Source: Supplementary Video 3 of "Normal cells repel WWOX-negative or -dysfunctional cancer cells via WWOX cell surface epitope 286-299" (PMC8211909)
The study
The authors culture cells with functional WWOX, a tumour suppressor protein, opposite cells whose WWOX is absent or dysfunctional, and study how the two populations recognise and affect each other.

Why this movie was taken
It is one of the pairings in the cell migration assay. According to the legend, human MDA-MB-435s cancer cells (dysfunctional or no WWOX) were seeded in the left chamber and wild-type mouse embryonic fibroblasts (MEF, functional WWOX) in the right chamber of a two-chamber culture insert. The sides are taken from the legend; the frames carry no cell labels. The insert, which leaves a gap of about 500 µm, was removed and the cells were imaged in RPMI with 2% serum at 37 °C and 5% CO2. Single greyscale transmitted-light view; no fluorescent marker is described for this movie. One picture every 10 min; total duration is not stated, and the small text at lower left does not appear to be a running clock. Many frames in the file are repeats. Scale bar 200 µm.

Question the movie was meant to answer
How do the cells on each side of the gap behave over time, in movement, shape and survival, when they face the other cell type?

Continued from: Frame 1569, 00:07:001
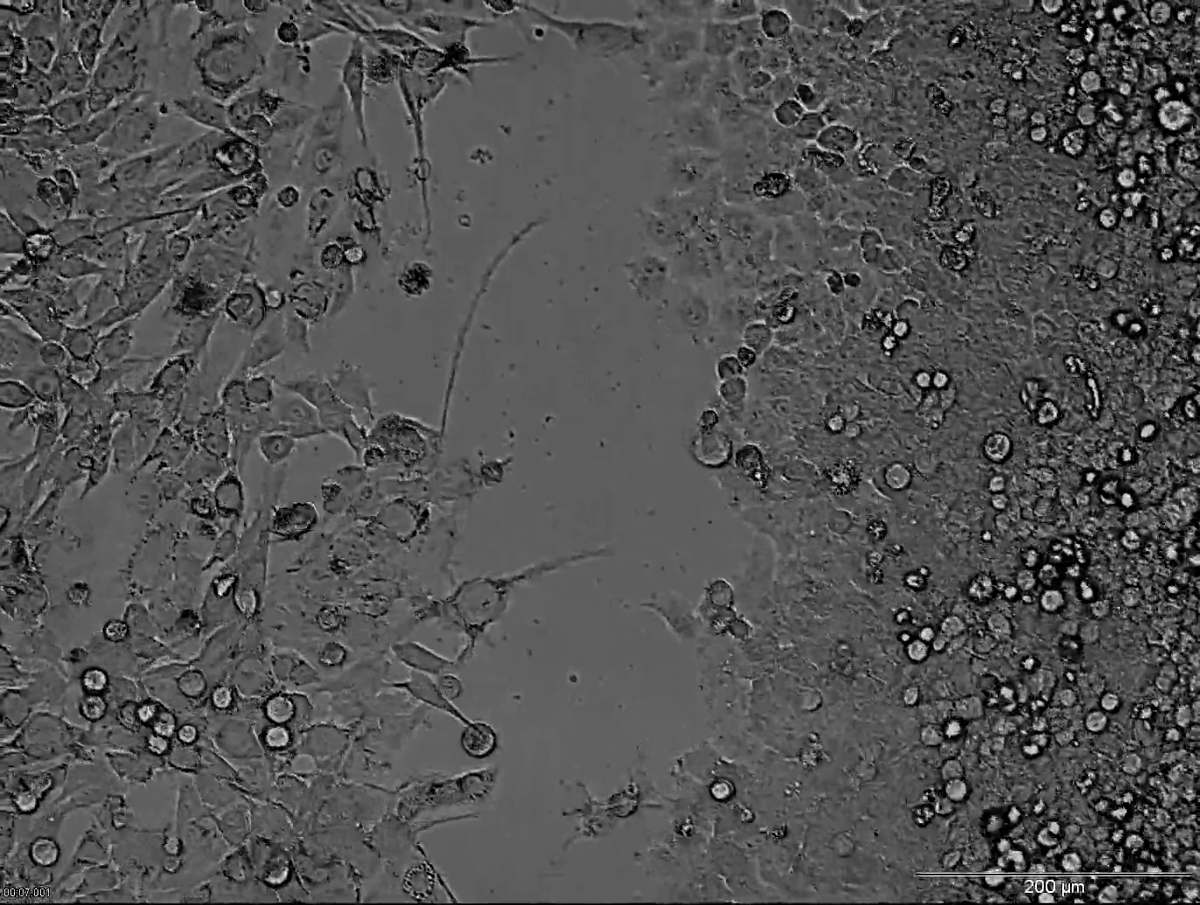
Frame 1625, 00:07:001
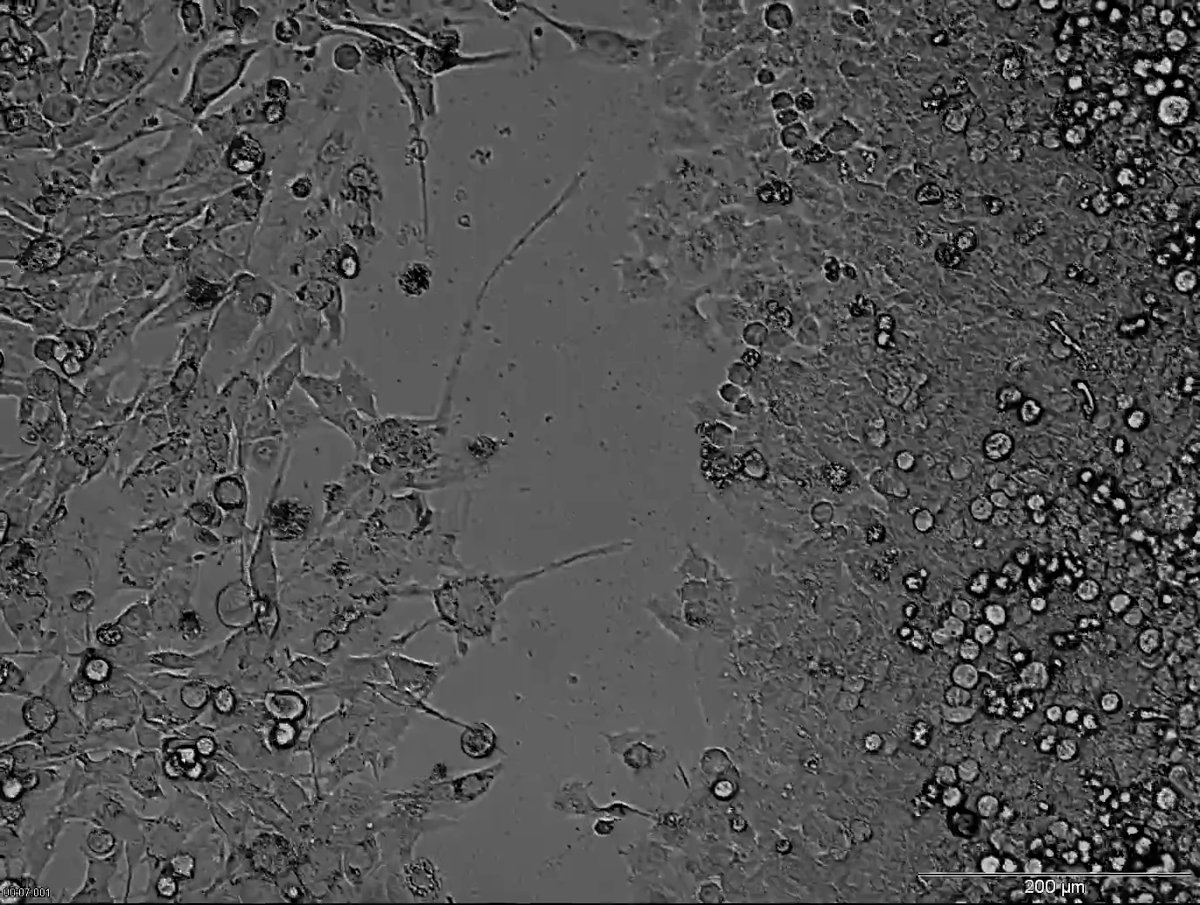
One MEF at the middle edge now dies without visible cancer-cell contact. The leader that stayed spherical breaks into a dark, granular cluster, producing no daughters, so death fits better than mitosis. Just below it, the cluster of small round MEFs respreads into angular cells, showing that rounding there was partly reversible. The upper MEF edge gains about 20 µm through ruffled lamellae, while more smooth round cells accumulate deep in the sheet.

At the lower site, the contracted body separates into a star-shaped cell that respreads near the MEFs and a smaller fan-and-sphere remnant with a thin process toward them. This suggests it was a pair, though division is possible; the identities and any contact remain uncertain.

The MDA-MB-435s processes grow again. The long one lengthens by roughly 45 µm, its tip now about 40 µm from the MEFs, so its pause was temporary. The star-shaped cell's gains nearly 20 µm, but neither cell body follows. Behind the front, the shrunken oval cell becomes spiky and granular, strengthening the reading of death.

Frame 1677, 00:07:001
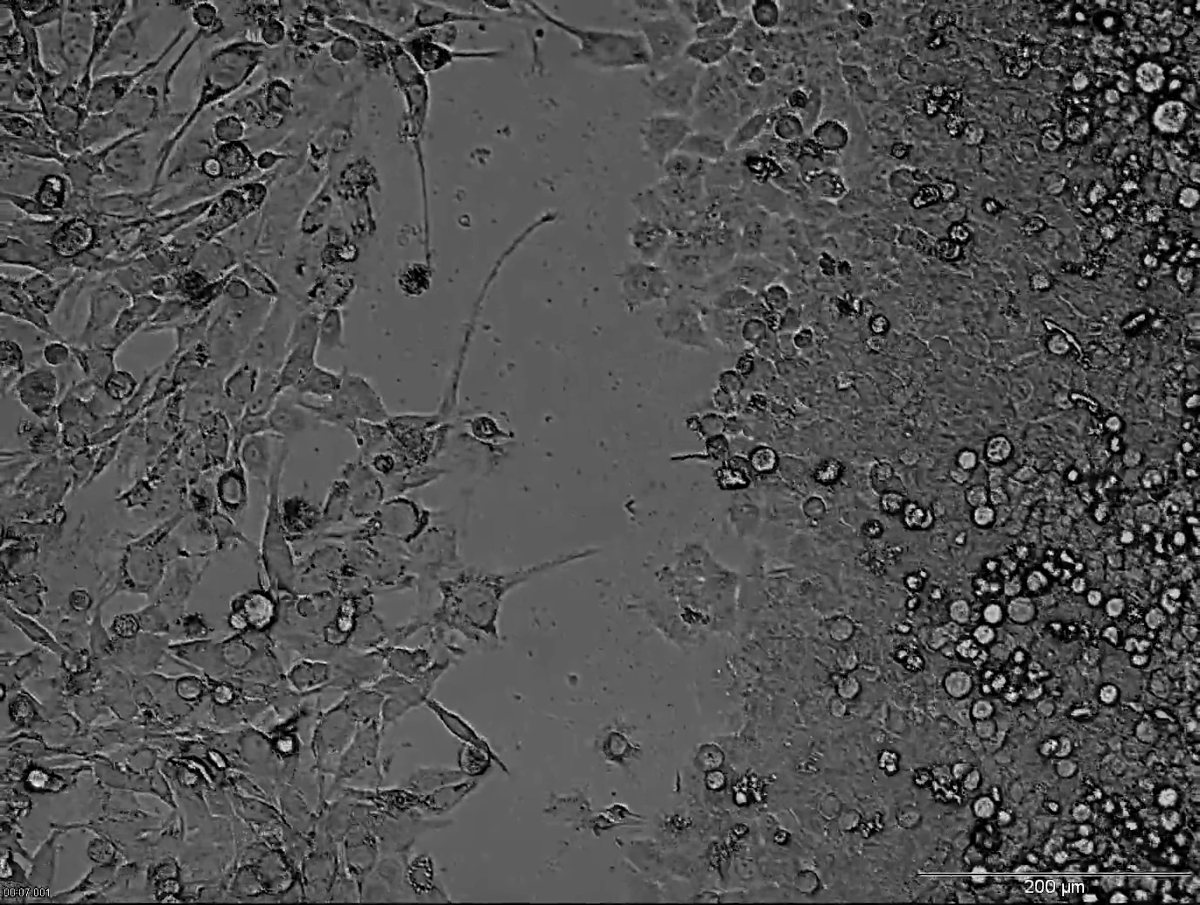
The MDA-MB-435s cells lose reach again, so the recent process growth did not become travel. The long process shortens by roughly 40 µm and the star-shaped cell's by about 20 µm, while both cell bodies stay put; tip adhesions probably fail before the rear releases. At the lower front, a spindle thickens along the rounded cell's stalk and slides past it, gaining only about 10 µm. The dark granular body just ahead of the front is the remnant of the mid-gap scout, which has stayed rounded in nearly the same place since it lost its processes. It now extends arms and becomes a small spindle, so its collapse was probably a long loss of adhesion rather than death.

The MEFs respond differently along their edge. The upper cells flatten into distinct polygons, and the two lower-middle angular cells spread into a broad, ragged lamella. The dying middle leader's debris condenses beside a new round cell. Near the lower site, another MEF becomes a large smooth sphere, then a granular cluster, with no daughters, so death is likelier than division. The uncertain cells lie about 100 µm away and contract; no touch is visible.

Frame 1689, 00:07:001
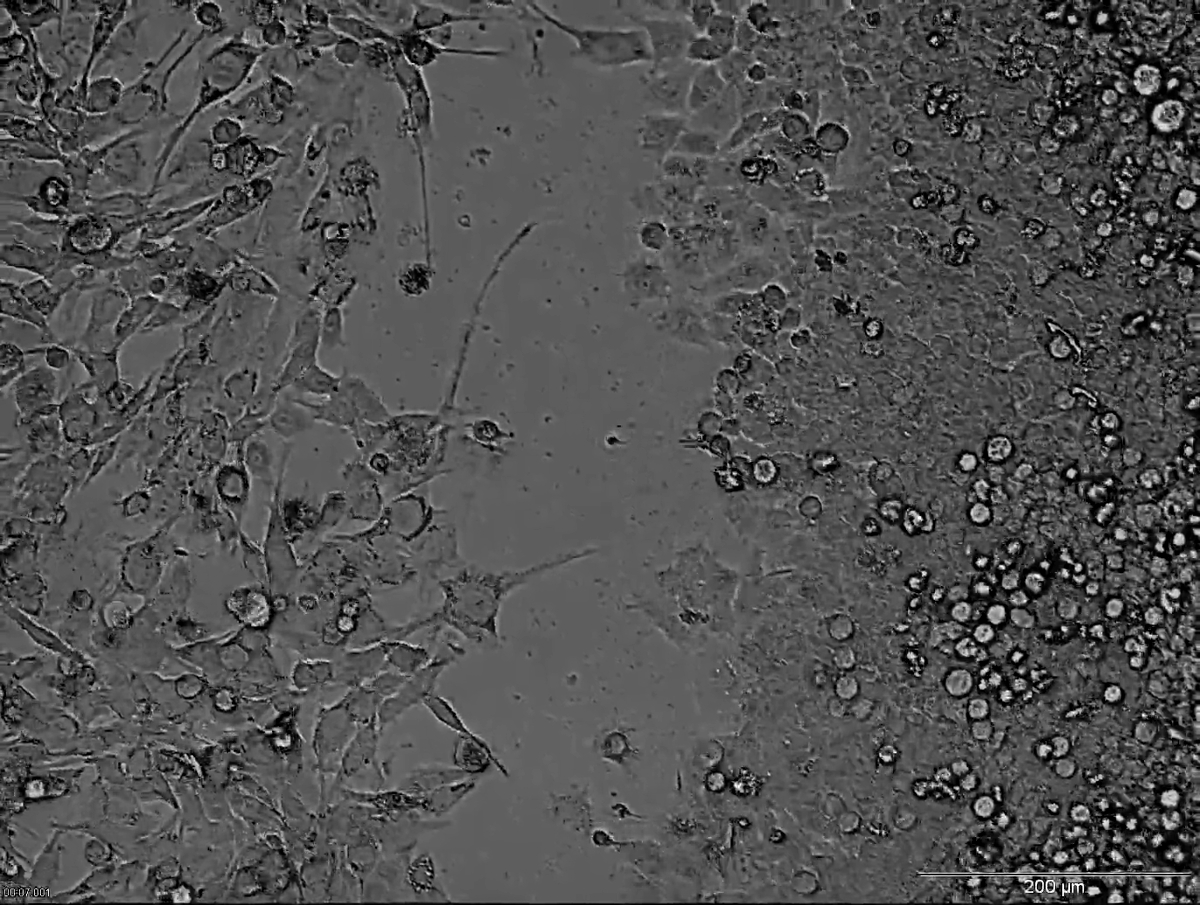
The cells on both sides still probe the gap without moving into it. At the middle edge, a small round MEF extends a thin process to roughly 40-45 µm toward the cancer cells, then loses most of it within about half an hour. A small tailed body appears some 20-25 µm beyond its tip from one picture to the next, so a torn-off fragment is possible but drifting debris is at least as likely. The process touches no cancer cell.

The long MDA-MB-435s process shortens by another 15 µm or so, while the star-shaped cell's process nearly holds its length. Neither cell body advances, as if anchored behind.

At the lower site, the star-shaped cell of uncertain identity draws in its arms and rounds, and the smaller remnant shrinks into two compact, tailed fragments. Fragmentation favours death of the remnant, but without contact its cause is open. One spread upper-edge MEF becomes a sphere; mitosis would fit, as for many spheres at this edge before, but detachment is not excluded. Deep in the MEF sheet, the rounded cells largely persist, suggesting lasting loss of adhesion there.

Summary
Both populations move into open space, but in different ways. The in-frame text does not run. The file holds about 507 distinct pictures, so at one per 10 min the movie spans roughly 84 hours, plus two apparent breaks in recording (at least an hour just past the middle, probably two or more in the last quarter).

At the start, loosely packed MDA-MB-435s cells (WWOX-deficient) face a crowded MEF sheet (WWOX-functional) across roughly 490 µm. Early on, the MEFs flatten and advance collectively, probably driven by crowding and free edge. The cancer cells hold back, then release scouts. After the middle, one scout rounds and loses its processes, an upper loner rounds and later dies, and a lower spindle touches a MEF. That MEF rounds about an hour later without clearly dying. Soon after, an upper spindle touches another MEF, which stays spread while the spindle abruptly retracts. The MEFs along the upper edge then pass through a wave of division: spheres become pairs, and the pairs respread.

Late on, cancer cells at the front send out processes up to about 150 µm long or more, but their bodies do not follow. By the end, the MEF edge has gained roughly 200-250 µm and the cancer front roughly 100-150 µm, leaving a gap of about 100-200 µm. Round cells have accumulated in both populations, most heavily deep among the MEFs.

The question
The movie answers this partly. Movement and shape are clear: MEFs advance as a cohesive sheet of spreading and dividing cells, while MDA-MB-435s cells elongate, scatter and retract. Survival is mixed, since cells die on both sides. The upper loner's death is clear. The scout's is not: its rounded body stays in place and re-extends arms near the end.

The loner died and several edge MEFs condensed without visible contact, and one spindle survived touching a MEF, so killing by contact is not shown. The two best contacts gave different outcomes: one MEF rounded without dividing, and one spindle recoiled from a MEF that did not change. A late, intact upper spindle also appears to abut the MEF sheet at the end. Whether either side senses the other cannot be judged without a same-cell or empty-gap control; low serum, crowding and differing motility could explain the behaviour.

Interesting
1. Cancer cells extend long processes without moving their bodies (late in the movie). The longest bends toward the MEFs, comes within about 40 µm and withdraws. Rear anchorage or weak contractility could uncouple protrusion from travel. I am fairly confident of the behaviour, but not of its cause. Imaging paxillin and myosin light chain, then restoring WWOX, would test this; matched gaps facing MEFs or nothing would show whether MEFs matter.

2. MEFs at the edge divide in 2% serum, most visibly in a wave along the upper edge. At least nine spheres there become pairs, many within about 40-90 minutes, and daughters respread into the front. I am confident that division explains most of this rounding. Why it clusters in time and place is unknown; free edge, spreading or partial synchrony are guesses. A cell-cycle reporter and a mitosis block would show the timing and how much division, rather than crawling, advances the sheet.

3. Bright round cells accumulate deep in the MEF sheet, far from the cancer cells. Crowding, low serum or extrusion seems likelier than a cross-gap effect, though diffusible factors remain possible. I am confident they accumulate, but not that all are dying. Annexin V and caspase-3/7 reporters, with varied density, serum and MEF-only cultures, would separate these.

